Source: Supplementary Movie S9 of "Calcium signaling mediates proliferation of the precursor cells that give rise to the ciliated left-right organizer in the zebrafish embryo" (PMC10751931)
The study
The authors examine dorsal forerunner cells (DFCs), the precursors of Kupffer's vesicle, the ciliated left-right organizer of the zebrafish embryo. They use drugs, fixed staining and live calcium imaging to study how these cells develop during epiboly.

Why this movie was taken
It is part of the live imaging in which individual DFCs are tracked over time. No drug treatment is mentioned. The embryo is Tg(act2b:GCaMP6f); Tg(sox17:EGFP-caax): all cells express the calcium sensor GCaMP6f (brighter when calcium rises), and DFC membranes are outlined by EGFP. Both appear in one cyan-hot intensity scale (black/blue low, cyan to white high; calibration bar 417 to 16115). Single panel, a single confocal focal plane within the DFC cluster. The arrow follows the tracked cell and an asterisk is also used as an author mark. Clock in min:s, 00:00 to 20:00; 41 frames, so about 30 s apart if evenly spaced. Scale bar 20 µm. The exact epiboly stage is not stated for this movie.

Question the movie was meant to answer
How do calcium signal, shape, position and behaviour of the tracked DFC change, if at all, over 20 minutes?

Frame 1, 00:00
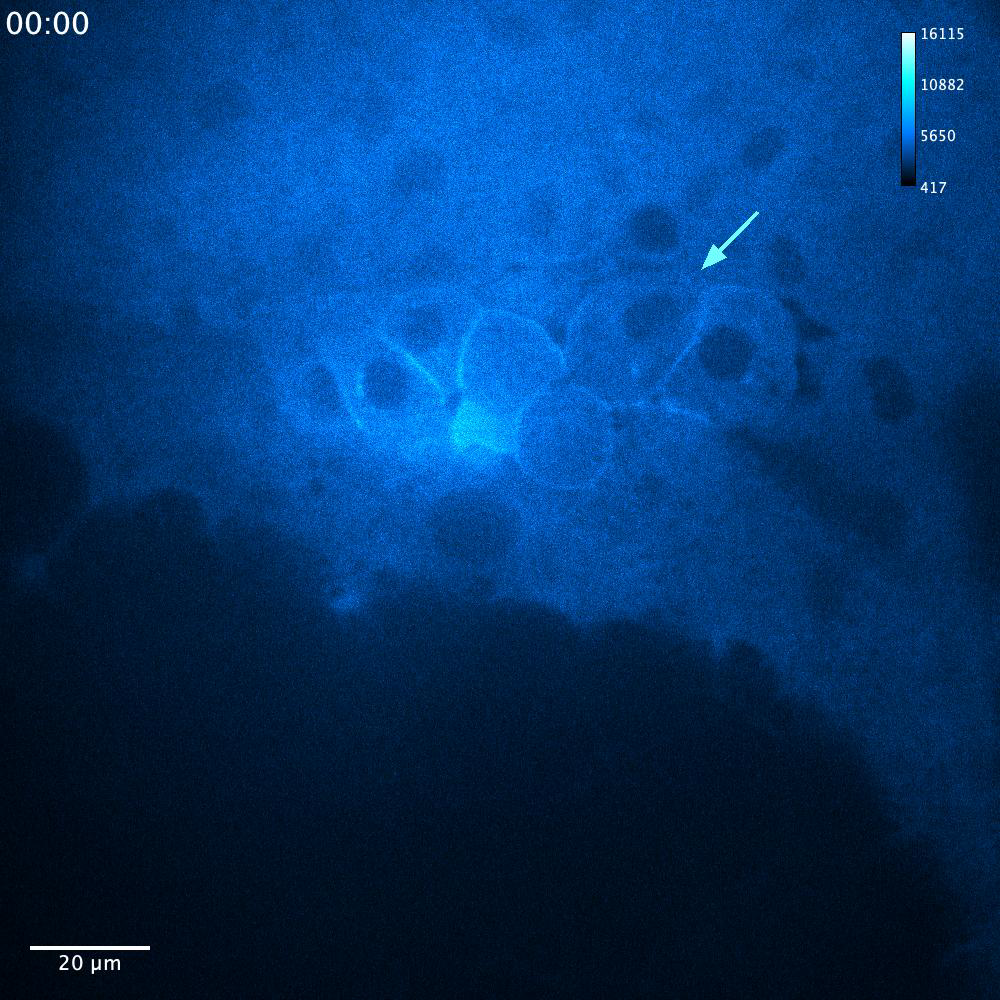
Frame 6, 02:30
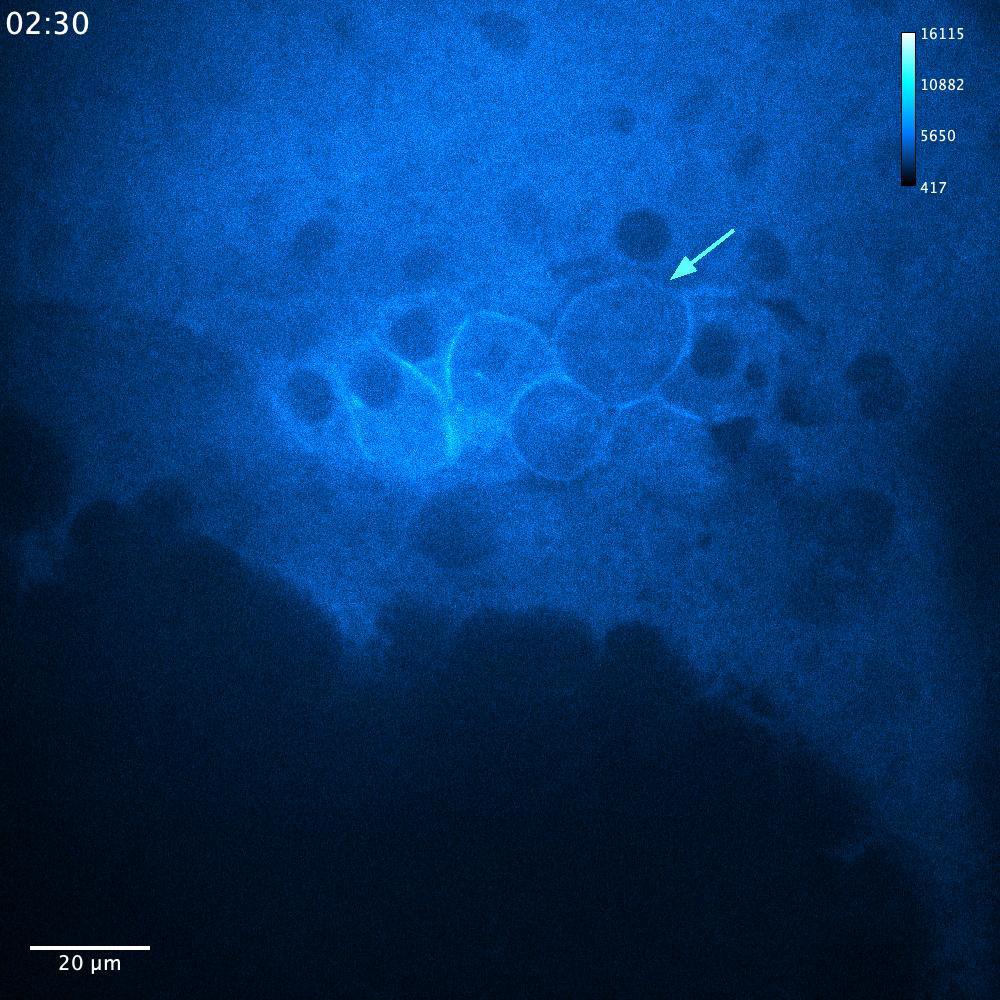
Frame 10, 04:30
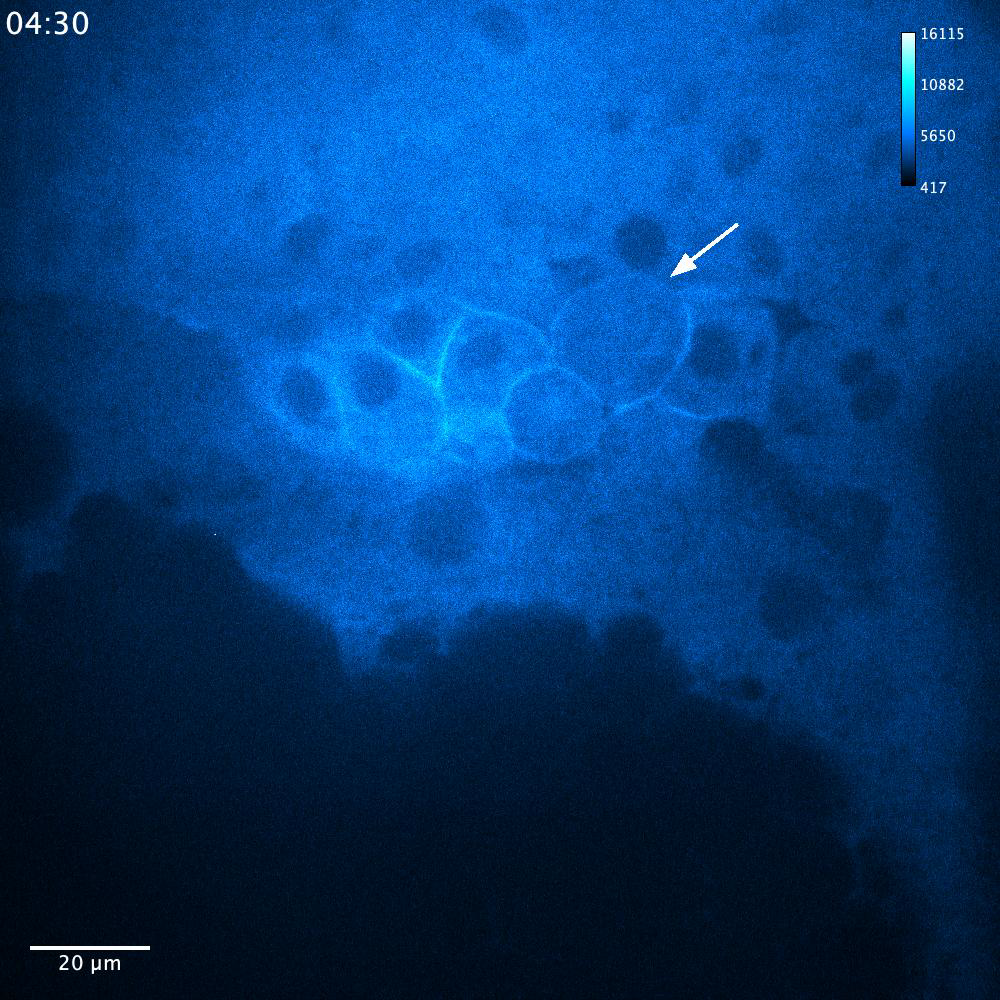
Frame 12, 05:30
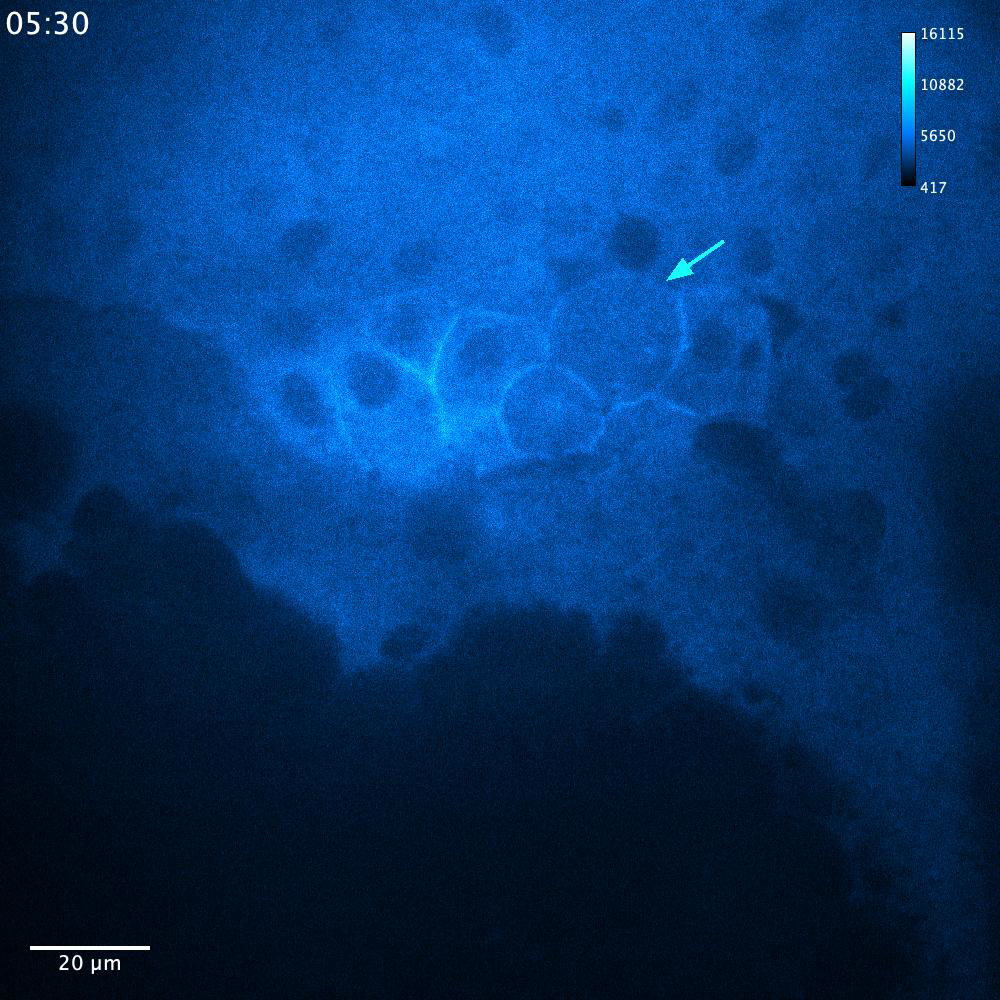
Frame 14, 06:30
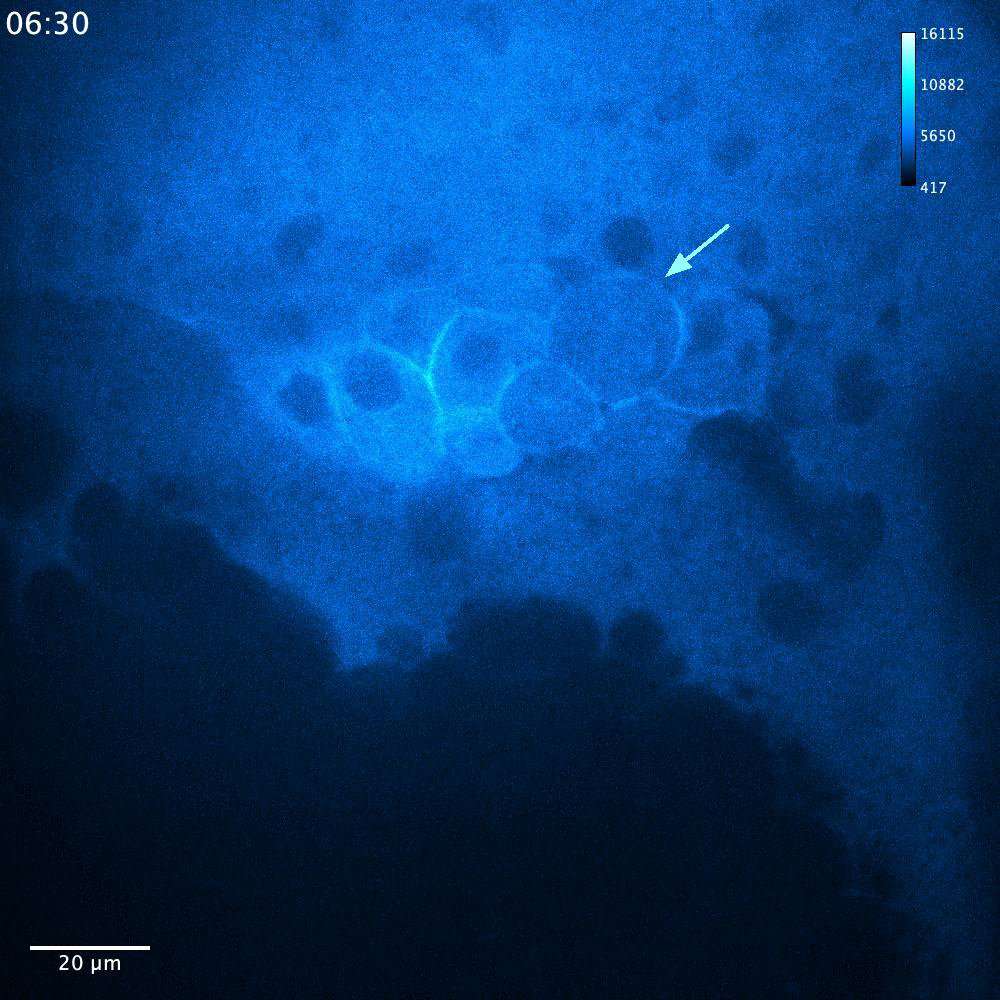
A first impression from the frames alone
Brief nuclear GCaMP rise in a DFC about to divide, with little cytosolic change. Seen: the nuclear shadow (about 0.82 of cytosol at 00:00 in my notes) fades by about 01:00. At 01:30 the same territory is about 10% brighter than the cytosol, and by 02:30 the cell is an even 22 µm sphere. The next DFC's nucleus stays dark throughout. Inference: simple leakage of the sensor should stop at equality, so the overshoot suggests a nuclear or perinuclear calcium release around envelope breakdown. The authors mark this frame, so they know of the event. Unexplained are its confinement to the nucleus and whether it comes before or results from envelope permeabilisation. Organelles crowded out of the nuclear region could give a similar small contrast.

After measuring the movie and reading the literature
Nucleus fills with calcium sensor as division starts
In the one cell measured, a zebrafish organizer-precursor about to divide, the dark nucleus fills with a calcium sensor and is briefly about 7% brighter than the rest of the cell; the authors report this as nuclear calcium release, but the lasting loss of the dark nucleus looks more like the nuclear envelope opening, which was not tested directly.

In the one tracked dorsal forerunner cell, the dark nucleus is lost before division and for one frame the contrast reverses. I inverted the movie's colour bar to recover intensities. Relative to a plane fitted through its own cytosol, the nuclear territory goes 0.82, 0.84, 0.93, 1.07, 1.01, 0.98, 1.00 from 00:00 to 03:00. The 01:30 excess is about seven times the spread of matching patches of cytosol in the same cell. The reader's 10% is the uncorrected value; 7% is fairer. The patch has the place and area of the earlier shadow (48 against 44 to 51 µm2). Cytosol stays flat and the next cell's nucleus stays dark, so focus, drift and display scaling do not account for it.

The cause is untested: there is no envelope marker, no calcium-insensitive protein, and only 30 s sampling. What follows is inference, for this cell.

The large part, shadow to equality, does not behave as a transient: by eye no comparable shadow returns until the cell divides at about 13:30. In the paper's other example, Figure 7A, the marked nucleus is dark at 0 s and not evident at 60, 120 and 180 s, whereas cytoplasmic events in this line last 5 to 17 s. Lasting loss of exclusion is what envelope breakdown does to a cytosolic protein.

The small part, the 7% overshoot, is the only piece that could demand calcium. The reader argued that leakage must stop at equality. It need not: in C. elegans an inert tetrameric GFP rises above cytosolic level in the nuclear volume at breakdown, because organelles stay outside. Against this, that excess lasts to metaphase, while here it is gone by 02:30, with a slight one-sided dip. A brief calcium pulse is about equally possible. My attempt to show dark daughter nuclei reforming was inconclusive.

No second event was found in the five other movies decoded; only S8 suits the test and it contains no nucleus disappearing. S4 to S6 are projections; S7 was not inspected.

The event is the source paper's own result: Figure 7D is this cell, and nine of ten such cells divided about 12 min later. Nuclear events were seen in 5 of 12 DMSO and 0 of 12 inhibitor-treated embryos, but these drugs also reduce DFC mitosis, so this does not prove a calcium origin. The paper allows a passive marker but, in what I read, never raises sensor influx. The observation is not new; what remains is a caution. A calcium-insensitive red protein imaged beside GCaMP would decide it.

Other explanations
1. True nuclear or perinuclear Ca2+ release at or just before breakdown, on top of leakage. For: overshoot above equality is brief, followed by a slight dip; Ca2+ rises near breakdown are described in early embryos (review); events absent in 12 of 12 inhibitor-treated embryos. Against: cytosol flat; lasting shadow loss is not a transient; SERCA inhibitors also reduce DFC mitosis, so fewer mitotic entries would lower these events too, and only 5 of 12 DMSO embryos had one. About 45% for contributing to the +7%; about 10% for the whole change.
2. Ca2+ rise before any envelope opening (authors' implied order). Not testable at 30 s. Frame 3 (0.93) is already filling before the overshoot, but a rising nuclear Ca2+ signal would look the same. About 15%.
3. Focus change. Would explain shadow loss but not a brighter patch of the same footprint; neighbour nucleus and membranes stay in focus. About 5%.
4. Noise, display or annotation artefact. Excluded for frame 4 by the same-cell null. Under 3%.
(1 and 2 overlap with the main explanation.)

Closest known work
Nearest: PMC10751931 (source, opened): same cell, same event, read as nuclear Ca2+ flux preceding mitosis. Left as new: only the measured ratio course and the sensor-influx caution.
PMC11222656 (opened): in C. elegans meiosis and mitosis soluble tubulin and an inert tetrameric GFP concentrate above cytosol in the nuclear volume at breakdown (nocodazole-treated tubulin 1.2-fold), explained by volume exclusion. Same: overshoot beyond equality in a formerly excluding nucleus. Differs: species, probe size, and persistence to metaphase.
PMC9247304 (opened by keyword): review linking mitotic calcium to envelope breakdown, with conflicting reports.
PMC6910830 (abstract only): centrosome-localised, prolonged Ca2+ signal in mammalian mitosis.

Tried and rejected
- Automatic nucleus tracking in S8 by local minimum jumped between targets and hit window edges; not used.
- The right daughter's local-minimum ratio (0.90 to 0.96) is biased low and cannot show nuclear reformation; this test of the envelope reading is therefore inconclusive.
- The left neighbour's reappearing nucleus (0.94 to 0.97 in frames 1 to 5, then 0.89 to 0.93) uses the same biased minimum; it is visible in a check but is no longer offered as proof.
- The round neighbour's central patch as a calcium-free control: rejected, since gradient was not removed and Ca2+ cannot be excluded.
- Display or illumination drift: reference tissue changes 2.4%, nuclear territory 31%, over frames 1 to 4.

